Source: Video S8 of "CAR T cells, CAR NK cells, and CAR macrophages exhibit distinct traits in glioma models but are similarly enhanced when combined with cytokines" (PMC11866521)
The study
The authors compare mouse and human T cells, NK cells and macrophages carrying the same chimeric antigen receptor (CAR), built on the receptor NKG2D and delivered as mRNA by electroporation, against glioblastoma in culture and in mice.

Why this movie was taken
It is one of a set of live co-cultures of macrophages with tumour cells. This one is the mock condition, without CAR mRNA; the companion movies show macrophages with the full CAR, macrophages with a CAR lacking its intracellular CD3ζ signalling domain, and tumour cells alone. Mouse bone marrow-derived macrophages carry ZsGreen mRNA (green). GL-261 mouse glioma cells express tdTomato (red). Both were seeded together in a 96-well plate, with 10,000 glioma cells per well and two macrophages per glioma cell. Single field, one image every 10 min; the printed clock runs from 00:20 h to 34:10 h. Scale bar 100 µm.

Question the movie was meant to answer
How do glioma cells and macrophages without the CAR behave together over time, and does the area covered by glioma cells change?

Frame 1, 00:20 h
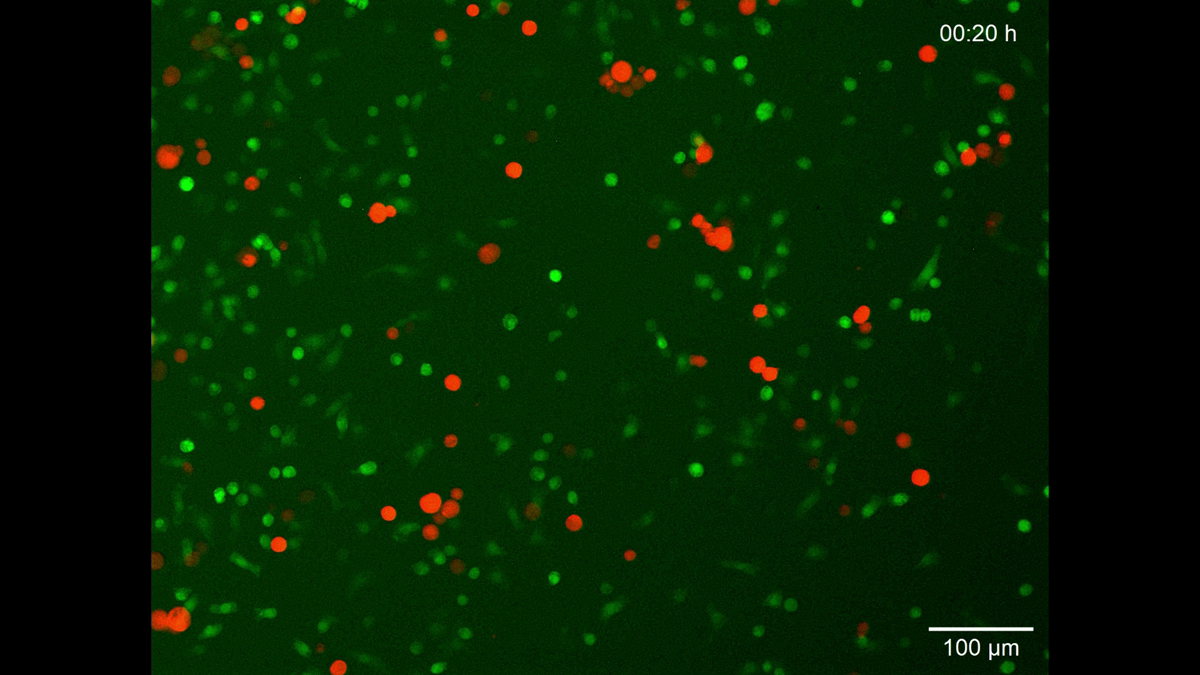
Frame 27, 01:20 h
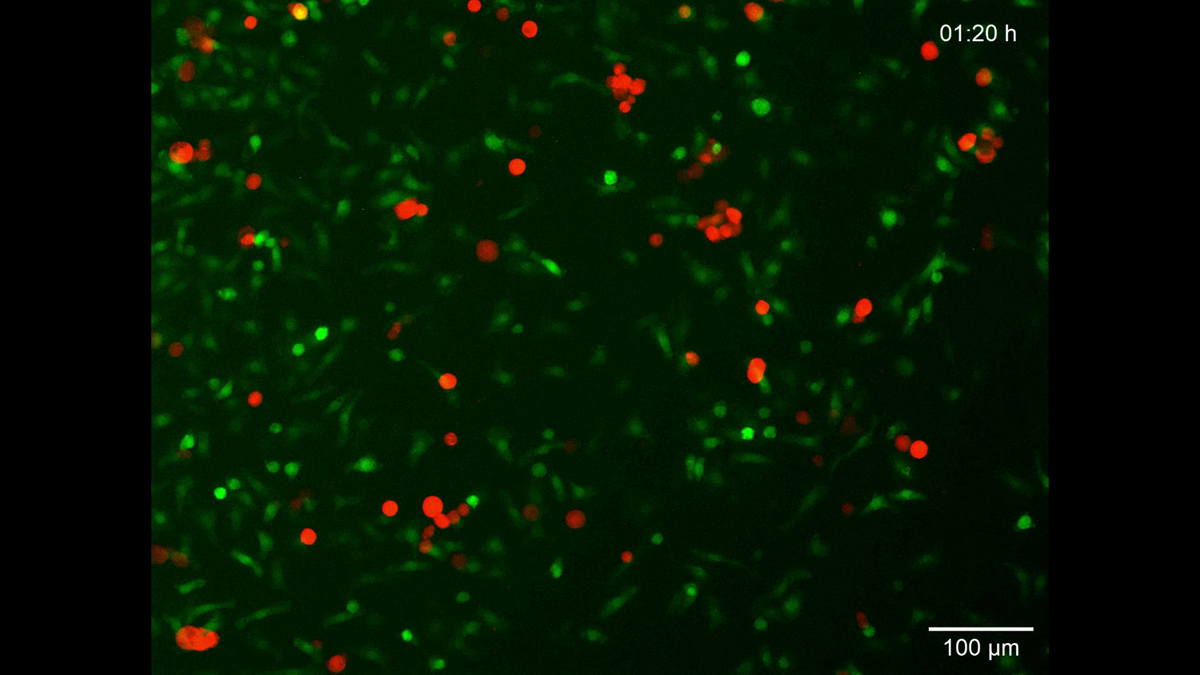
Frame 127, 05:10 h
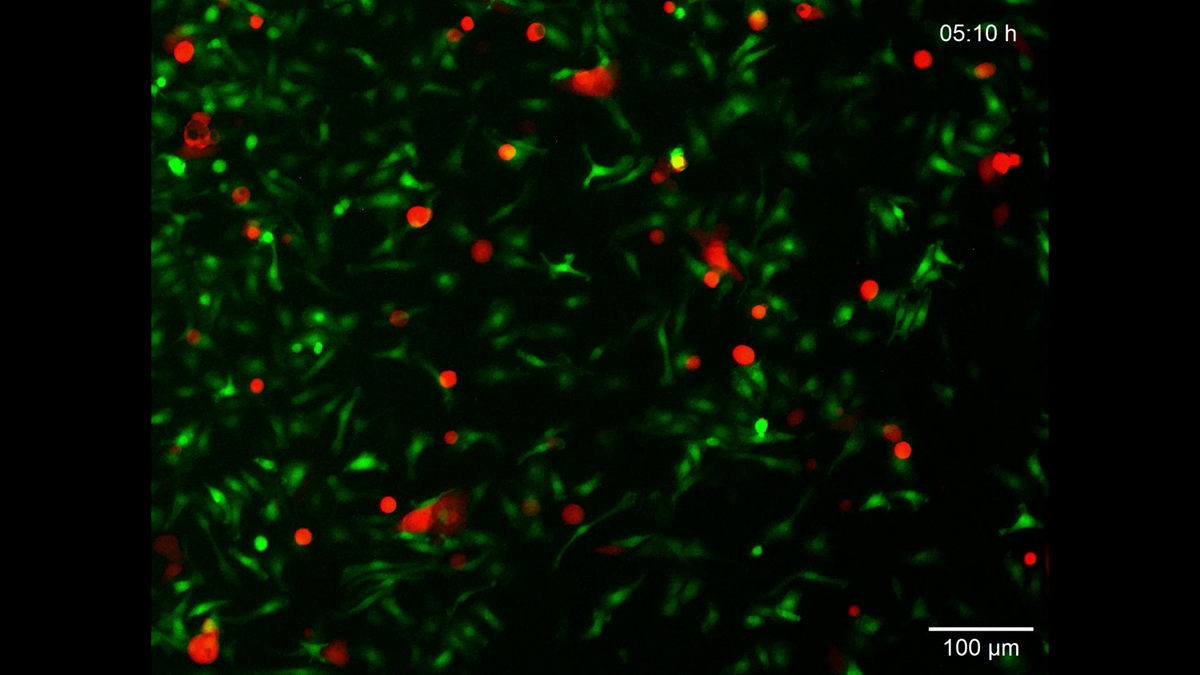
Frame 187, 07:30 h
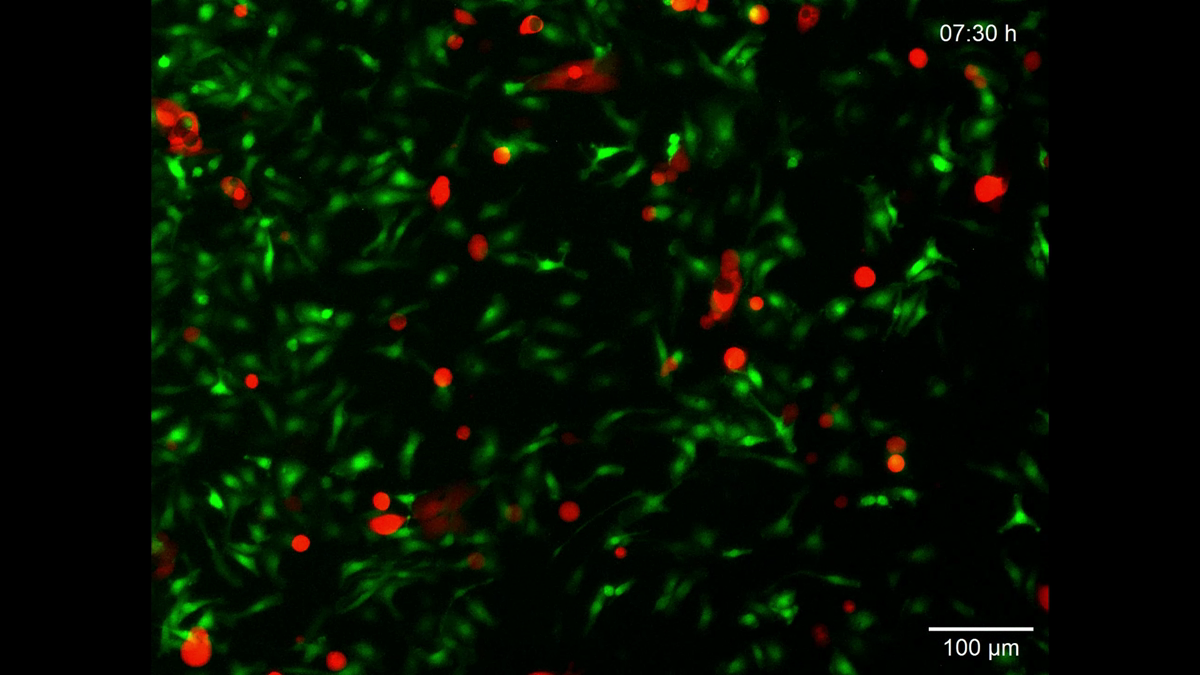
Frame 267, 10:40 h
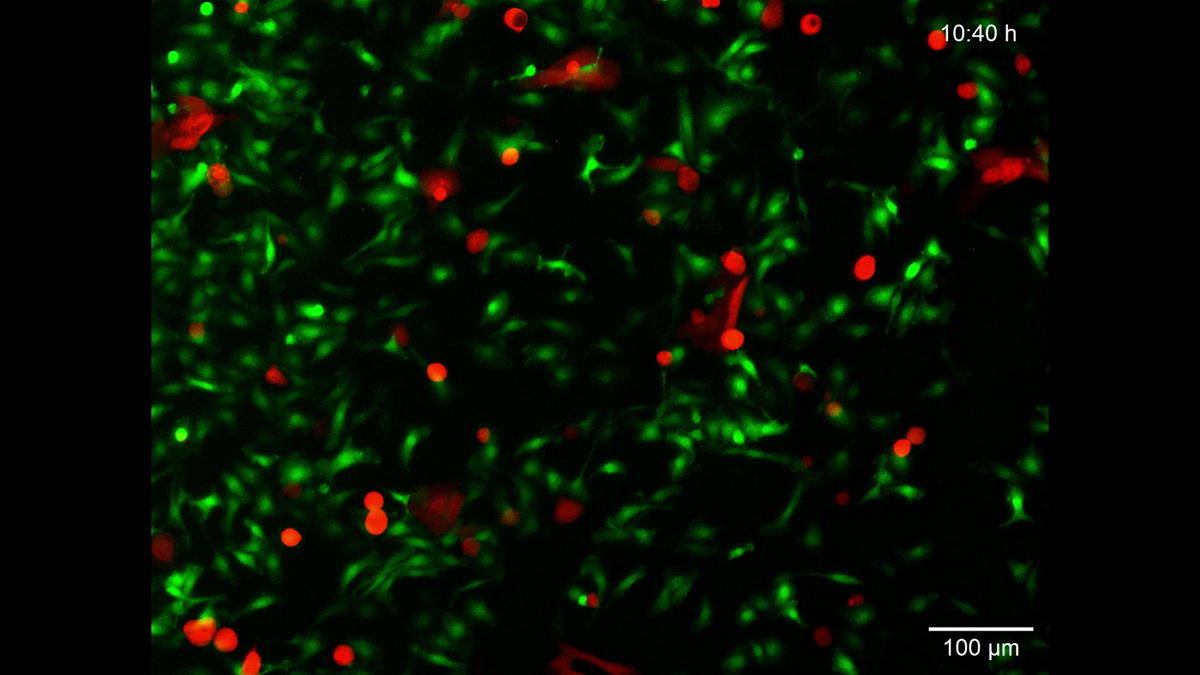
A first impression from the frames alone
An apparent single glioma cell, formed when two round cells close into one outline, later separates into two unequal bodies at a macrophage contact. Frames: at 00:20 h a larger bright and a smaller dim round glioma cell touch. By about 04:10 h they form one smooth outline, which then rounds, becomes a wedge, a long spindle and a Y shape without a visible partner. From about 22:20 h one arm passes a group of macrophages. By 25:20-25:30 h it is a thick distal piece joined by a thin neck that overlaps ZsGreen, and by 26:20 h there are two separate bodies. The smaller keeps its tdTomato for about 8 h and becomes a spindle with a bright centre at 34:10 h. My note 15 simply called these two linked glioma cells and did not trace them back. Inference: an overlain or internalised partner may have re-emerged, a binucleate cell may have divided without rounding (division by traction), or an anucleate fragment may have pinched off where macrophages held the neck. The bright centre hints at a thicker, perhaps nucleated region. A third cell arriving unseen is still possible.

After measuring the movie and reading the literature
Glioma cell pair looks single, separates hours later
In one movie, two touching glioma cells rounded into what looked like one cell and about a day later that body drew apart into two unequal pieces; two similar sequences were found among glioma cells filmed without macrophages, so macrophages are not needed for it, though what was inside the pieces was never labelled.

What cannot be tested comes first: there is no nuclear or membrane label, so whether the small body has a nucleus, and whether two membranes were always present, stays open.

The event itself, n = 1, is real. A bright and a dim round glioma cell touch at the start, roll around each other, and by about 02:40 only one outline is seen. Between 25:20 and 25:30 h one red object becomes two. Red before (216k) equals the sum after (161k + 54k), so the small body came from that object. No other red body lies nearby during the single-outline phase in the frames sampled.

The first reader did not describe the phase between. On spreading at 14:00 h the object has bright and dim zones, and at 17:30-18:50 it is a dumbbell with 21-23% of the signal in a dim fan. I first took the steep step between zones as a sign of overlapping cells. A check went against that: 25% of objects in the tumour-only movie and 39-53% in the macrophage movies have an equal step, so I dropped it. The dim share also rose from 8% to 22% in an hour, a nucleus-like oval is seen only in the large body, and the pieces are unequal.

Two sequences in the tumour-only movie (2 of 12 detector candidates) run from two touching round bodies to one outline to two separate cells. In one, the pair are daughters of a division at 11:30 h; they close into one outline by about 14 h and separate at 20:10 h with a thread. In the other, two apposed round cells form a rod and part by about 10 h. Macrophages are therefore not required. In the CAR movie one parting with neck and thread occurs away from macrophages; none was confirmed in the truncated-CAR movie. Whether macrophages helped in S8 is untested: they overlap the neck in that single event.

I put two cell units all along at about 60%, an anucleate fragment at 20%, a fused or binucleate cell pulled apart at 13%. The narrow tail that filled by flow suits the fragment; the visible starting pair and a compact apex in the small body suit two cells. Flat tdTomato decides nothing.

The paper uses this movie only for confluence. Nearest known is cytofission of detached fibroblasts after re-adhesion (PMC6702736). What remains new is a sighting in mouse glioma, with unequal pieces. The practical lesson is that one smooth wide-field outline need not be one cell.

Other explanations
(1) Anucleate fragment pinched from one cell, about 20%. For: tail 5-10 px wide and tapering at 24:00-24:20, then filled by flow; nucleus-like oval only in the large body; 75/25 split. Against: two bodies at the start with no visible departure, compact apex in the small body from the outset. Flat red does not help. (2) Truly fused or binucleate cell divided by traction, about 13%. For: S11 case (a) shows daughters closing into one outline and parting about 8.5 h after mitosis. Against: no mitosis seen in S8; no count of nuclei possible. (3) Partner taken inside and released (entosis), about 4%. No ring seen, but clipping would hide one. (4) Third cell arriving unseen, about 2%: against it, 216k to 161k + 54k. (5) Splice or display artefact, about 1%. SEPARATE QUESTION, macrophage role: ZsGreen overlaps the neck before separation in this one event. Cutting or holding is untested; 2 S11 cases part with no macrophages and 1 S10 case away from any, so it is not required, but could still have helped here.

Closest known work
NEAREST, opened: PMC6702736. Detached fibroblasts halt cytokinesis, stay bi-lobular, joined by a bridge, and most separate by traction ('cytofission') after re-adhesion, 6-9 h after replating; a few regress to binucleate cells. Same: poorly attached joined round pair, later separation on spreading with a stretched thread. Differs: human BJ fibroblasts held in suspension, nuclear and septin markers; here mouse glioma, no markers, and mitosis seen in S11 case (a) but not in S8. Left as new: only the sighting in GL-261, and the unequal 75/25 pieces. PMC10858565 (opened at keyword passages): tumour cells shed cell-body fragments and divide without mitosis in live imaging; fragments there float or are engulfed, here the piece stays attached and spreads. PMC2669054 (opened at passages): cleavage reverses in myxofibrosarcoma giving binucleate cells; no later separation in passages read. PMC5624876 (entosis stages) and PMC12341899 (enucleated cells migrate): abstracts only.

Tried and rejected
Internal step as proof of two overlapping cells: rejected, 25-53% of comparison objects have an equal one. Flat tdTomato as a test for lack of a nucleus: rejected, other objects also stayed flat or fell. Early red sums to test two stacked cells: rejected, clipped. Split-event counts as a rate by condition (13 in S8, 9 in S9, 8 in S10, 12 in S11): rejected, many are overlap artefacts in the montages. S11 candidate near (975,231): not counted, it merges with a neighbour before parting. First split detector gave no output, rewritten. Bright centre as evidence of a nucleus: at least partly recoil of the apex.

